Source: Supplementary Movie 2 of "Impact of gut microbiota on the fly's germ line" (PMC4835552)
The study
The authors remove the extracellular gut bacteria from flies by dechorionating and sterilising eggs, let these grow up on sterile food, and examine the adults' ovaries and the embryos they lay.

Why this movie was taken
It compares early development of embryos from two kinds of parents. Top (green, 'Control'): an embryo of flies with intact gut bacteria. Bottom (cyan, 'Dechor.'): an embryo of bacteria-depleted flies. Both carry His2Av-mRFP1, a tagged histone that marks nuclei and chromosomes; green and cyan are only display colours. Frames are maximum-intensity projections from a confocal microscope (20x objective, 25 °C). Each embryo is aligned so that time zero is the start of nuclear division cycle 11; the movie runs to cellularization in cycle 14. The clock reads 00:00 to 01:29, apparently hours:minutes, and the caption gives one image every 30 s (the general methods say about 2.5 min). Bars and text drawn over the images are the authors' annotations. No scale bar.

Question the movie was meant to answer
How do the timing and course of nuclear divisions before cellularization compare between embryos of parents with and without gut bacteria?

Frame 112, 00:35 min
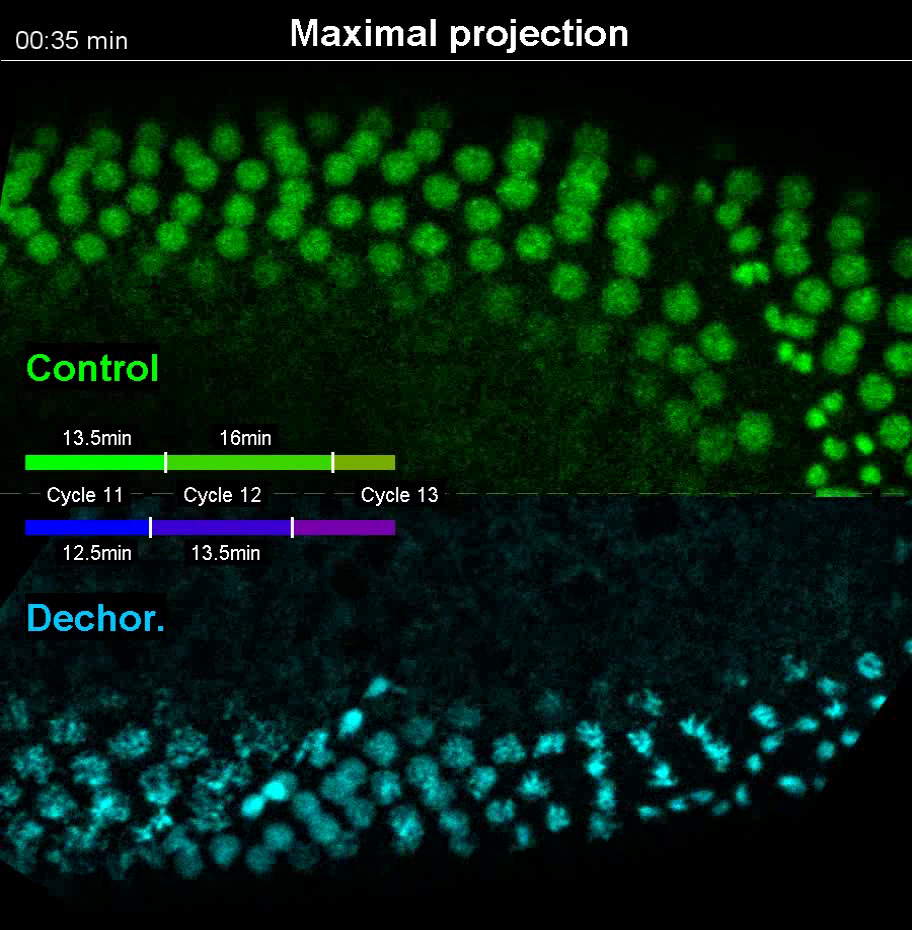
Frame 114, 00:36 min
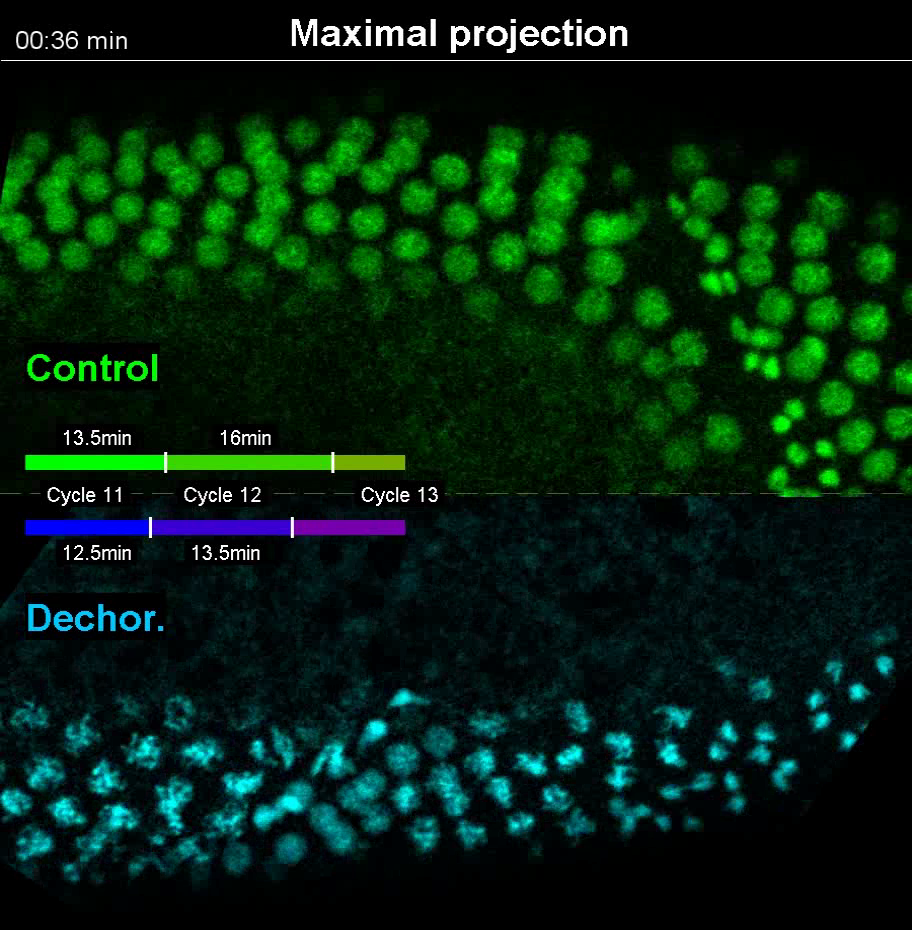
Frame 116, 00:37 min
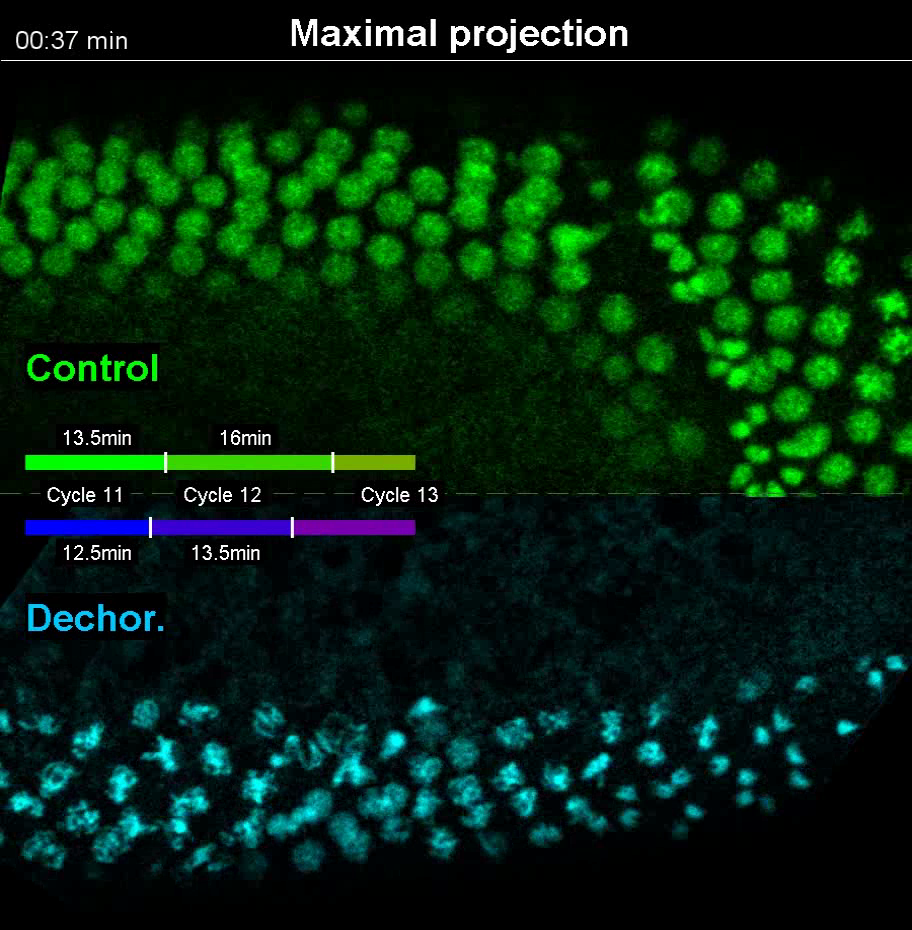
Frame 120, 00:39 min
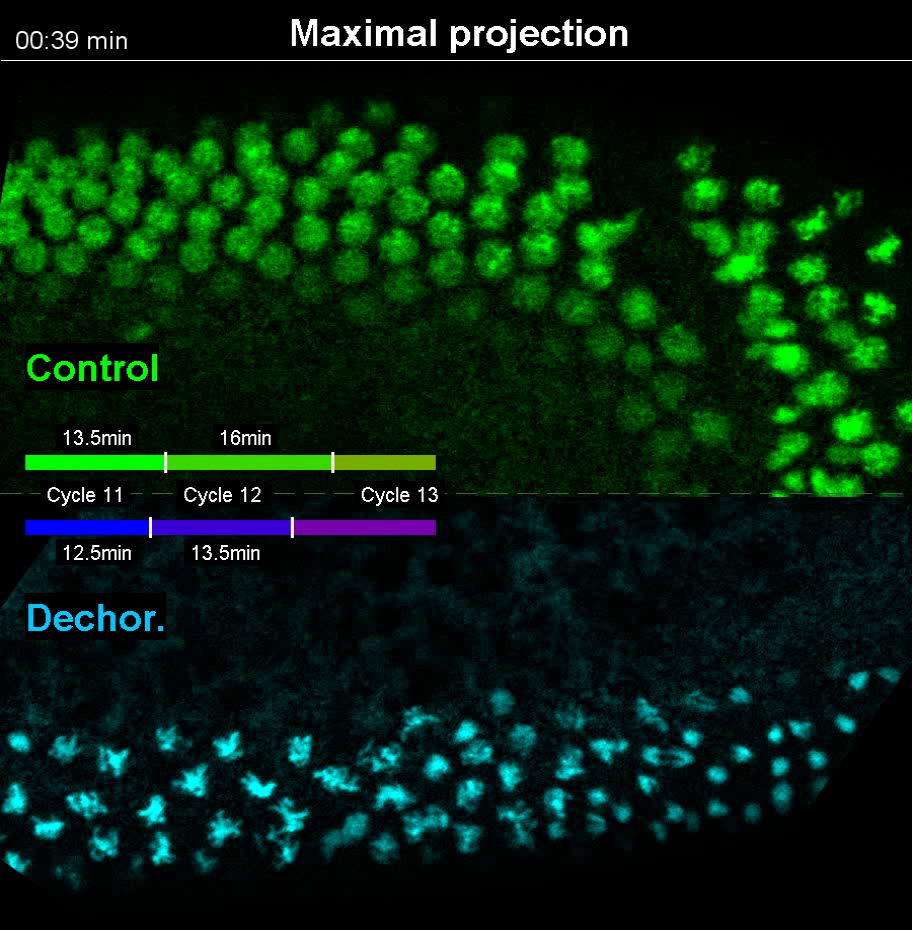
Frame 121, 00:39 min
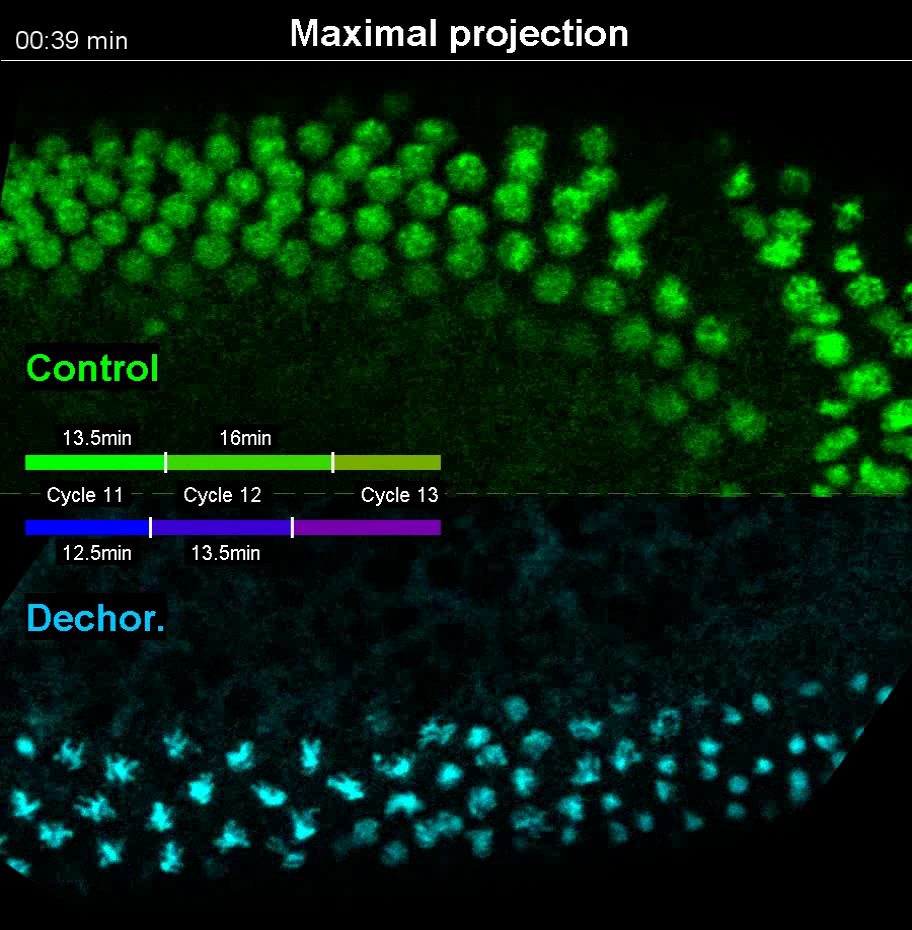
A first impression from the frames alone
Condensation and anaphase run in different spatial orders, and nuclei of two generations divide in one sequence. At 31-36 minutes the lagging nuclei already have coarse, clumped chromatin while the nuclei of the intervening belt are still smooth. Anaphase nevertheless passes in order from the leading end (about 36) through the boundary (about 42) to the lagging end (about 43-44). Belt nuclei therefore start condensing later but separate earlier. The lagging nuclei stay partly condensed for about 10 minutes, then divide as if they had joined the wave of the more advanced half. I infer that mitotic entry may be set locally while anaphase is timed by a signal spreading through shared cytoplasm, so a region that skipped a cycle can be re-entrained. Early clumping could instead be a damaged interphase state and not true prophase.

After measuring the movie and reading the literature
Two out-of-step halves of one fly embryo
In one fly embryo, a patch of nuclei that had missed a division condensed its chromosomes slowly and then separated most of them within about half a minute, while the belt between it and the other half did not divide cleanly, so the division wave was not seen to pass in order from one half to the other.

What cannot be tested comes first: there is one embryo, no marker of the envelope or of Cdk1, and no second movie of this kind. The test of anaphase order came out against the first reader's single sequence, though it does not settle the mechanism.

Nuclei of the early fly embryo share cytoplasm and divide in waves. In the bacteria-depleted embryo two domains are out of step. The lagging half divides at about frames 43-58 and next at 126; the leading half divides three times. At frames 70-84 a wave stalls at their border and leaves swollen nuclei. Before the next mitosis, chromatin is coarse in the lagging half and at the leading end while the belt between is smooth: 0.21-0.24, 0.19-0.22 and 0.13-0.16 at frame 103. Lagging nuclei take about 12-14 minutes from coarse to anaphase, against about 4.5 at the leading end. The one control embryo shows the same direction for both events, as published.

The claim that nuclei condense later yet separate earlier fits 3 of 14 flow-following windows, all inside the leading half. It fails beside the boundary. At frame 126 about 9 of 10 nuclei in the lagging interior separate in one 30-second step, against 0-1 of 6 at its far edge; automatic counts agree, 11 to 20 objects. None of about 8-9 belt bodies has clearly separated then; bridges and round blobs follow. So anaphase is not seen to pass in order through the belt.

Several results limit this. The far edge dividing last would also suit a fast wave from the boundary. One star at the near edge is late, but its neighbour is already splitting. Belt counts swing between 6 and 13, so some earlier belt divisions may be hidden. The estimate that the leading front would arrive 3.5-6.5 minutes too late is by eye and assumes constant speed. Neighbour spacing gives only weak support for a generation gap.

I favour two domains with their own mitotic schedules (about 0.5), over a signal that jumps a damaged belt (about 0.3). The cause is untested and nothing can be tied to gut bacteria.

The source paper gives mean cycle times and density only. The nearest paper opened describes lagging regions and failed divisions under heat; what is left as new is the comparison of the two orders across a boundary in this one embryo. Two key papers on Cdk1 waves and nuclear positioning could not be opened. I count this as a new case of a known kind.

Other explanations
1) An anaphase signal crosses from the leading half, speeds up in the primed lagging half, and damaged belt nuclei fail to respond (close to the first reader's idea). For: front near x=620 at frame 122 and lagging anaphase at 126; lagging figures waiting 2-3 min compact; left edge last; a nucleus at x about 445 splitting at 126. Against: no ordered passage through the belt; one star at the right edge later than the interior; arrival earlier than constant speed predicts. About 0.3.
2) Coarse chromatin as damaged or incompletely reset interphase. For: texture left over from the failed wave at x=270-450 and swollen ring-like nuclei there. Against: at x<180 nuclei were smooth at frame 70 (0.11-0.14), then coarsened steadily and mostly divided cleanly. About 0.15, and may combine with the best explanation.
3) Imaging artefact (crowding, focus, scaling). For: overlap lowers belt texture. Against: both textures occur in the same single frames, and the equally crowded leading end becomes coarse. Under 0.05.
4) Lack of gut bacteria as the cause: untestable with one embryo per group.

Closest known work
Nearest opened: PMC13197460: heat gives nuclear crowding, larger division asynchrony, a lagging central region and local mitotic failures. Same: a lagging region with failures. Left as new: condensation and anaphase orders mapped on both sides of a boundary after a skipped cycle, in one unheated (25 C) embryo.
PMC3813724 (opened): normal metaphase and anaphase wavefronts are identical. Same: the rule our control follows. Differs: no out-of-step domains.
PMC3566930 (opened): maternal mof reduction gives asynchrony, bridges and fallout. Same: bridges, asynchrony. Differs: mutant, fixed images. It cites Sullivan et al. 1993 on delayed anaphase of individual nuclei (title only, not opened).
PMC5374399 (opened): mixed-ploidy nuclei; PMC7608951 (opened): whole-embryo arrest. Neither shows this in the passages read.
PMC4999262 and PMC6499673 (Cdk1 waves; nuclear positioning) could not be opened; overlap untested.

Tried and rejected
Fixed-threshold onset per window: threshold too high, no usable onset. Telophase brightness: higher in the lagging half (40,000-45,000 against 28,000-35,000 units), which might mean extra DNA, but frame-wide brightening, depth and timing differ, so not read either way. Neighbour spacing at frame 103 (43 px at x<200 against 38-40 px at x>400) shows only a small difference and does not by itself support a one-generation gap; projection and clipping confound it, so the skipped division rests on following mitoses by eye. Object counts before about frame 121 are unreliable. The first large script gave no output. My earlier statement that anaphase starts inside the lagging half and reaches both edges later was too strong: the right side rests on 1 nucleus.

